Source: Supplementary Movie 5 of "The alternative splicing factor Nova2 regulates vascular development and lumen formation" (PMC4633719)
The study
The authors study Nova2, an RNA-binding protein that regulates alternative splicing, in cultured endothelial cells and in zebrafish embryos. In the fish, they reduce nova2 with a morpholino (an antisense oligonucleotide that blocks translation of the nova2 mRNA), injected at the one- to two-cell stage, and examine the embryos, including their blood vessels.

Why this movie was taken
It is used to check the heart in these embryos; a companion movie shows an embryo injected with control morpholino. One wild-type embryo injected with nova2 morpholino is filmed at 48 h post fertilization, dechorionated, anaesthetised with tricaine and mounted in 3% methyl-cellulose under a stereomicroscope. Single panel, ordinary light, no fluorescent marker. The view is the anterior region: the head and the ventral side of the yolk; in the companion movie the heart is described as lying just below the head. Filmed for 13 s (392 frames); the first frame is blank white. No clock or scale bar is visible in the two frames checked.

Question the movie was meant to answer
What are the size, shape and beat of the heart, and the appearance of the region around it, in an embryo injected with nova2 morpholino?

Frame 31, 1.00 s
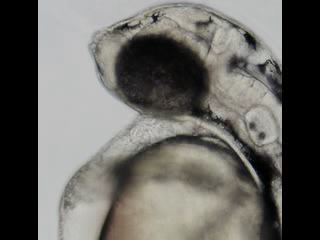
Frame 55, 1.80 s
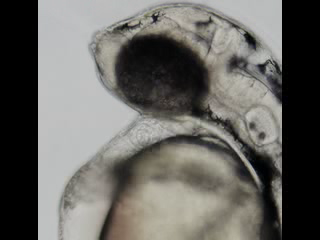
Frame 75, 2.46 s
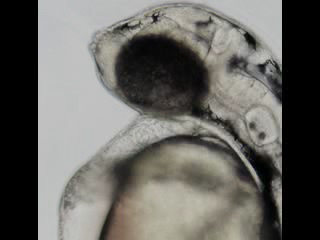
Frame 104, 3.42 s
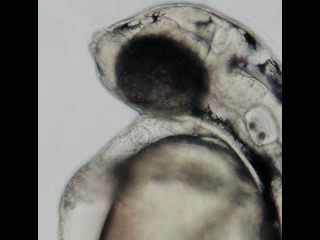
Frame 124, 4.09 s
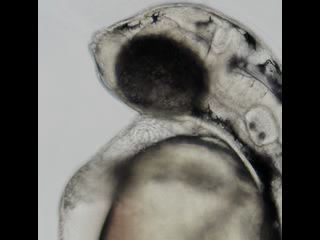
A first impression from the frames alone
The heart beats in sequence but looks pale, while blood colour stays at the edge of the yolk. Seen: both chambers change shape regularly, yet no dense or coloured contents are visible in them, while a blood-coloured area stays fixed on the front flank of the yolk. The notes report moving cells in the control. Inference: red cells exist but are probably held outside the active circuit, which separates circulation failure from loss of the heartbeat. Closed vessels, faulty inflow, weak valves with back-and-forth flow, or early haemorrhage are all possible. Focus and sparse sampling could also hide moving cells, and the colour could be partly optical at the yolk edge.

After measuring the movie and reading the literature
Heart beats, but head blood flow not seen
In the one filmed fish embryo with reduced Nova2 the heart beats regularly, yet no blood-cell movement can be detected in the head vessels, and a blood-coloured patch lies at the yolk edge, whereas the one control embryo filmed the same way shows obvious flow.

First, what is missing: there is one morphant and one control, no red-cell marker and no haemoglobin stain of this embryo. Cause, site of any block and frequency are untested.

A heart can beat without moving blood well. In 1 of 1 filmed nova2 morphants the heart contracts regularly (1.36 Hz against 1.42 Hz in 1 control; only about six new images per second), yet no moving cells can be detected in the head. In the control they draw continuous tracks over the head and behind the eye. The largest track is 21 pixels in the morphant and 177 in the control. This difference holds at all eleven thresholds tried and in all three thirds of the film. When control motion is added to the morphant frames it is found at full and half strength, and at full strength after 2-3 pixel blur, but not reliably at quarter strength or at half strength with 3 pixel blur. So head flow was probably below about half of the control's; complete arrest is not shown.

Other parts are weaker. The morphant heart looks pale and lacks the reddish mass seen in the control, but once each pixel's own median is removed, colour fluctuation is almost equal. The patch at the front yolk edge is truly coloured (R-G 18 against 3.6 at yolk centre), but yolk itself has a similar absorption ratio, and blur makes moving control blood look nearly as quiet. That the patch is trapped, still blood is therefore inference. Red on the ventral yolk also occurs in normal embryos.

The best reading is strongly reduced or absent red-cell circulation in this embryo, about 80%. Few red cells, morpholino toxicity, bleeding and a hidden focal plane remain possible.

The paper states that vessel defects were not haemodynamic because the heart looked normal, and notes small oedema. I found no statement on morphant circulation, nor a flow assay in Figs 5 and 6 or Supplementary Figs 9 and 11. It shows mutant bleeding and displaced haemoglobin stain. The movie thus weakens one argument: a normal beat is not normal flow. It does not overturn the endothelial explanation, since a rescued vessel forms a lumen beside an unrescued one.

The pattern is familiar: VEGF-A morphants lack circulating red cells with a near-normal heart, and nr2f1a and rasip1 loss reduce flow. New is only the gene, in one embryo, within a limited search.

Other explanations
(Likelihoods overlap; several can hold together.)
(a) Normal flow hidden by focus, pose, image rate or codec, about 12%. For: different pose/focal plane; detection lost with half-strength motion plus 3 px defocus. Against: same file type and rate show control flow; morphant head at least as sharp.
(b) Few red cells with plasma flow intact, about 20%. For: pale heart; clear plasma is invisible. Against: coloured patch.
(c) Patch is optical or yolk tint, about 25%. For: yolk OD ratio similar (1.29-1.50), orange inner edge in control too. Against: much stronger absorption; other dark edges neutral.
(d) Haemorrhage rather than stasis, about 20%. For: mutants bleed. Against: those bleeds are in head and trunk at 3-4 dpf.
(e) Morpholino toxicity, delay, or secondary to oedema as upstream cause, about 40%. For: oedema and circulation loss are common secondary effects. Against: mutants share oedema. No test possible here.
(f) Weak valves with to-and-fro flow: untested.

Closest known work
Nearest: PMC2448381 (opened): VEGF-A morphants at 2 days, oedema, no circulating red cells, essentially normal heart appearance, blood accumulating in aorta or tail. Same pattern; different gene, larger series, axial vessels lost.
PMC4144922 (opened): nr2f1a morphants lose circulation at 48 hpf with oedema; calls these common secondary results of vessel defects.
PMC8380458 (opened): rasip1 mutants, lumen defects, haemorrhage, oedema, reduced flow; cites ccm1/heg1 morphants without flow.
PMC7696531 (opened): heg1 mutants, blood stagnation at 96 hpf, but heart dilated and slow.
PMC6033906 (opened): yap1/taz mutants, 34/45 without circulation.
PMC8358048 (opened by keyword): nova2 fish reused for unc5b splicing; no circulation statement in the passages returned.
Left as new: only the gene (nova2) and the fact that the movie cited for normal haemodynamics shows no detectable head flow, in 1 embryo.

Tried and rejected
Patch stillness as proof of stasis: failed the blur test. Heart redness above 9 as proof of an empty heart: threshold post hoc, and median-subtracted fluctuation equal. Hand-drawn kymographs: morphant vessel paths guessed, so RMS 0.76 and 1.08 vs 1.54 and 2.76 not relied on. Patch colour as haemoglobin proof: yolk alone gives similar OD ratios. Exact heart rate and chamber delay: about 6 images/s. Periodic-power maps: dominated by block noise outside vessels.

